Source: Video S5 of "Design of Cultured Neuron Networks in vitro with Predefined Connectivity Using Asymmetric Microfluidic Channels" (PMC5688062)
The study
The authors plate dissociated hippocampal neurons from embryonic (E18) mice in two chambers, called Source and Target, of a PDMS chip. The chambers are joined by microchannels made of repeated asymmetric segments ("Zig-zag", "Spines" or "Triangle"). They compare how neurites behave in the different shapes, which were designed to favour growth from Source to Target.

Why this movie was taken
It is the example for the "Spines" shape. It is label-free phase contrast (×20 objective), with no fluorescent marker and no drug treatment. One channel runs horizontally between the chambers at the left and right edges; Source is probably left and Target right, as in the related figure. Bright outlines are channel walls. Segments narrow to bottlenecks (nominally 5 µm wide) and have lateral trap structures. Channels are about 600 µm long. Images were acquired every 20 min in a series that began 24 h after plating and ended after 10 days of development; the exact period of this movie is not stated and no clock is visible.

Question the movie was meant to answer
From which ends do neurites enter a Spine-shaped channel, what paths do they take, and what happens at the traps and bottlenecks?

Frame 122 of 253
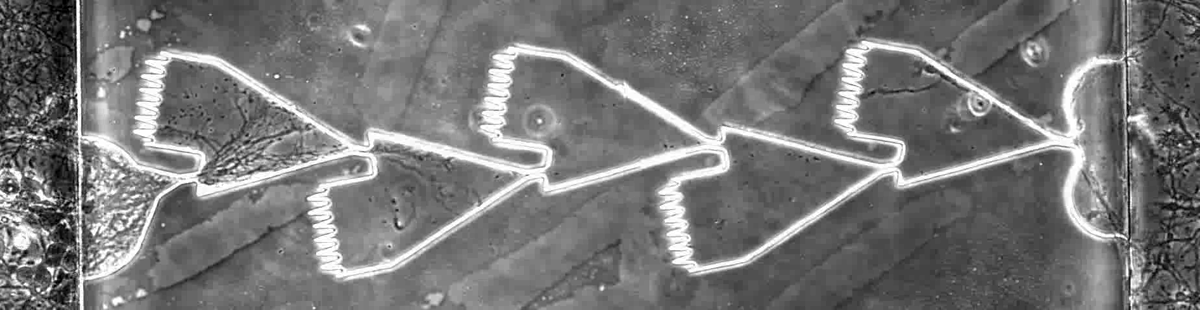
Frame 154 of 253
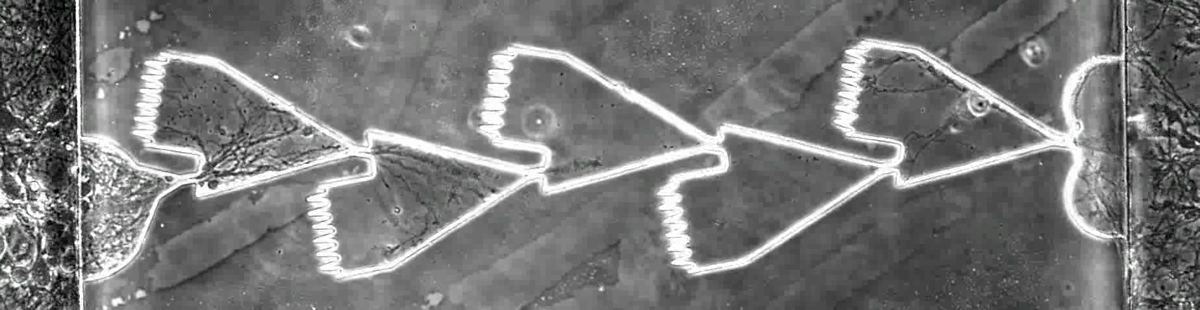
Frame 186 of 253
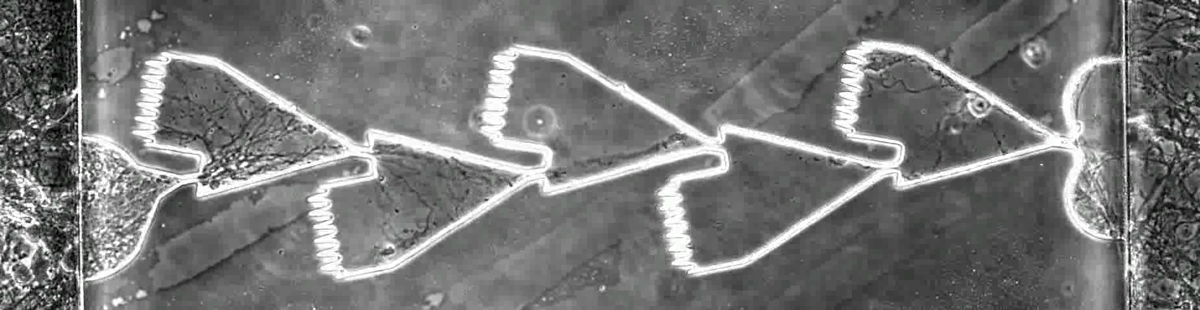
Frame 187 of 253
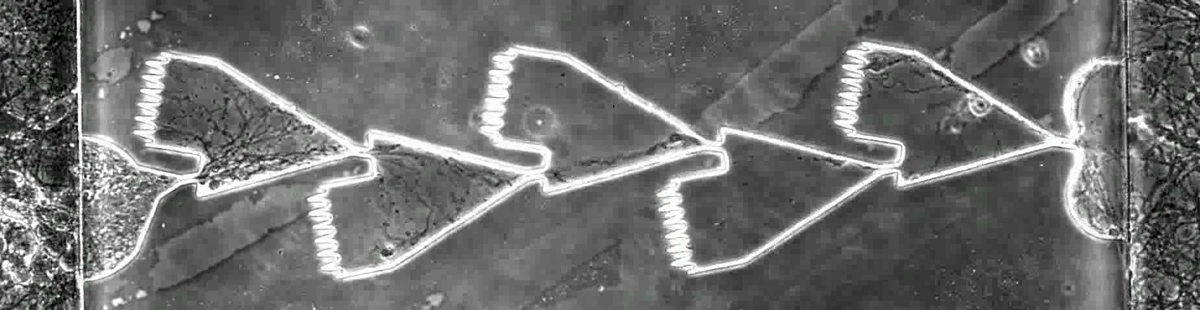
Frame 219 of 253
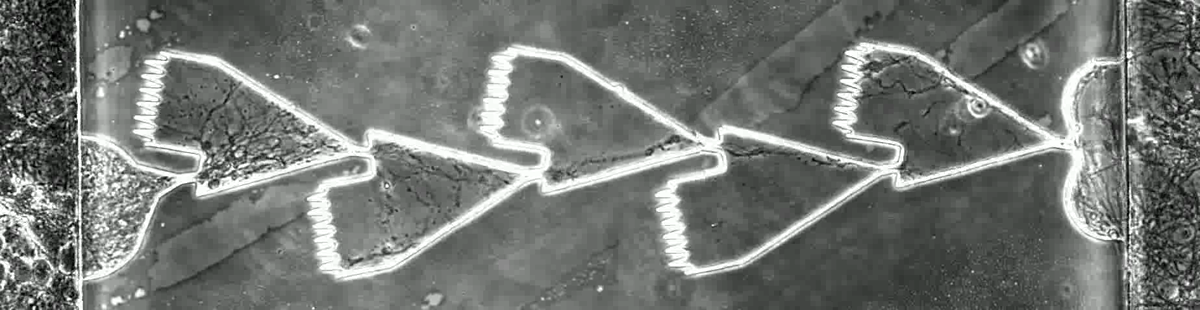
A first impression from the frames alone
A Target neurite passes the fifth bottleneck against the intended direction, from the place designed to turn it back. Seen: Target processes cross to the hooked recess and loop there. One branch turns back (frames 140-144) while another tip stays beside the throat. At frames 154-155 a dark tip emerges on the Source side of that throat, well before any Source neurite is visible in the fourth segment. It advances about 20 µm and then nearly stops. Inference: because the recess lies beside the throat, it may hold branching tips near the opening and so raise the chance that one finds it. The trap could then be a delay with a leak rather than a diode. The link through the bright throat is inferred from order and direction.

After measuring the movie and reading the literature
Nerve fibre slips backward past a one-way trap
In a channel shaped to let nerve fibres grow mainly one way, one fibre from the wrong end very probably slips through the first narrow gap on its route and then stalls, a kind of leak that the authors already report and illustrate with this same movie.

What cannot be tested comes first. Whether the recess causes leakage needs passages per tip and a channel without a recess; this paper's movies offer one Spines channel and one event. Passage through the throat is hidden by its bright wall, so continuity is inferred.

The event itself is real. Target processes enter the last segment along its upper wall, and some reach the serrated pocket. One leaves the wall near a bright particle, reaches the recess beside throat 5, and is looped there by frames 133-140; a branch turns back by frame 143. Under the upper wall of segment 4 no tip passes threshold in frames 148-154. From frame 155 a dark tip moves left, its edge going from x=859 to x=831 by frame 159, then staying at x=823-831 to frame 190. That is about 20 µm of growth, then a stall. The Source front is then still in segment 3, moving right, at x about 600 at frame 154; Source-side material appears beyond throat 4 only at about frames 190-194. Direction and order make a Source origin unlikely.

A strip above the last segment's lower wall shows only the recess corner and a fixed spot before frame 155, and detects new processes later, so a second hidden Target process is less likely, though not excluded within the saturated wall. Against the reading: a simple box measure does not separate the event from earlier fluctuations, and image resets about every 12 frames make the loss of the looped branch at frame 157 unreliable. The tip precedes that reset.

Ordinary wall following and chance entry suffice as cause (edge following). The paper says most Spine neurites are caught in one lateral trap while those on the other side can pass, so the recess may be the leaky side and not a place designed to turn neurites back.

The leak is in the source paper. Fig 3F cites this movie, says some Target neurites grow through the bottleneck alongside the boundary, and sketches the route. The Discussion says axons can overcome traps, so several are needed; Fig 4A measures backward growth, and Fig 2E shows it in triangles. The photo resembles frame 231, a later leftward tip, so the frame 155 event is not the one pictured but is of the same kind. An independent barbed-channel study saw backward axons pass at most two barbs.

Verdict: a correct observation, ordinary and already reported; only its timing, its stall and an untested recess idea are extra.

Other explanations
A. Source neurite hidden along a bright wall. For: walls saturate. Against: the tip first appears at the throat 5 end and moves left while the Source front is at x about 600 in segment 3. About 4%.
B. Debris or compression artefact. For: static particles nearby, image resets, noisy box signal. Against: ordered movement over frames 155-159, starting before the reset at 157, persisting at least 30 frames. About 3%.
C. A different Target neurite hidden in the halo of the last segment's lower wall. For: halos hide processes, and the Fig 3F sketch draws a path from the right end. Against: a strip above that wall shows only the recess corner and a fixed spot at x=974-981 in frames 134-156; new processes along it appear from about frame 170, which shows the strip can detect them. A process within the saturated wall itself is not excluded. About 10%.
D. Ordinary wall following and chance entry, with no special role for the recess (a rival to the cause, not to the event). For: axons follow PDMS edges (PMC11497309), and the paper states passage alongside the boundary. Against: nothing decisive. About 85%.

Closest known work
PMC5688062 (source paper, main parts read): nearest. Same movie, same kind of leak reported; no recess-as-launch-point idea.
PMC4630305 (opened, passages): nearest independent paper. Barbed channels between two chambers; axons also grew in the opposite direction but never passed more than two barbs. Same limited leak; static staining, different geometry.
PMC11497309 (opened, passages): axons follow PDMS edges and pass narrow constrictions. Explains the wall path; not about traps.
PMC8229331 and PMC10146337 (search result only): later asymmetric-channel chips; not opened.
PMC10213452 (search result only): stomach-shaped one-way guides; not opened.
Left as new: only the time course of one passage and its stall, plus an untested idea about the recess.

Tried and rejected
Suspected that Fig 3F's left arrow mislabels the Source bundle in segment 3, which grows rightward. The photo instead matches frame 231, where a separate tip extends leftward; dropped. Considered that the turned-back branch retracts as its sibling crosses; fading starts earlier and ends on an image reset, so the timing cannot be trusted. A box-darkness measure failed to separate the event from earlier fluctuations. A dense kymograph of S1, S3 and S10 was discarded because its positive control, this event, was not detected.

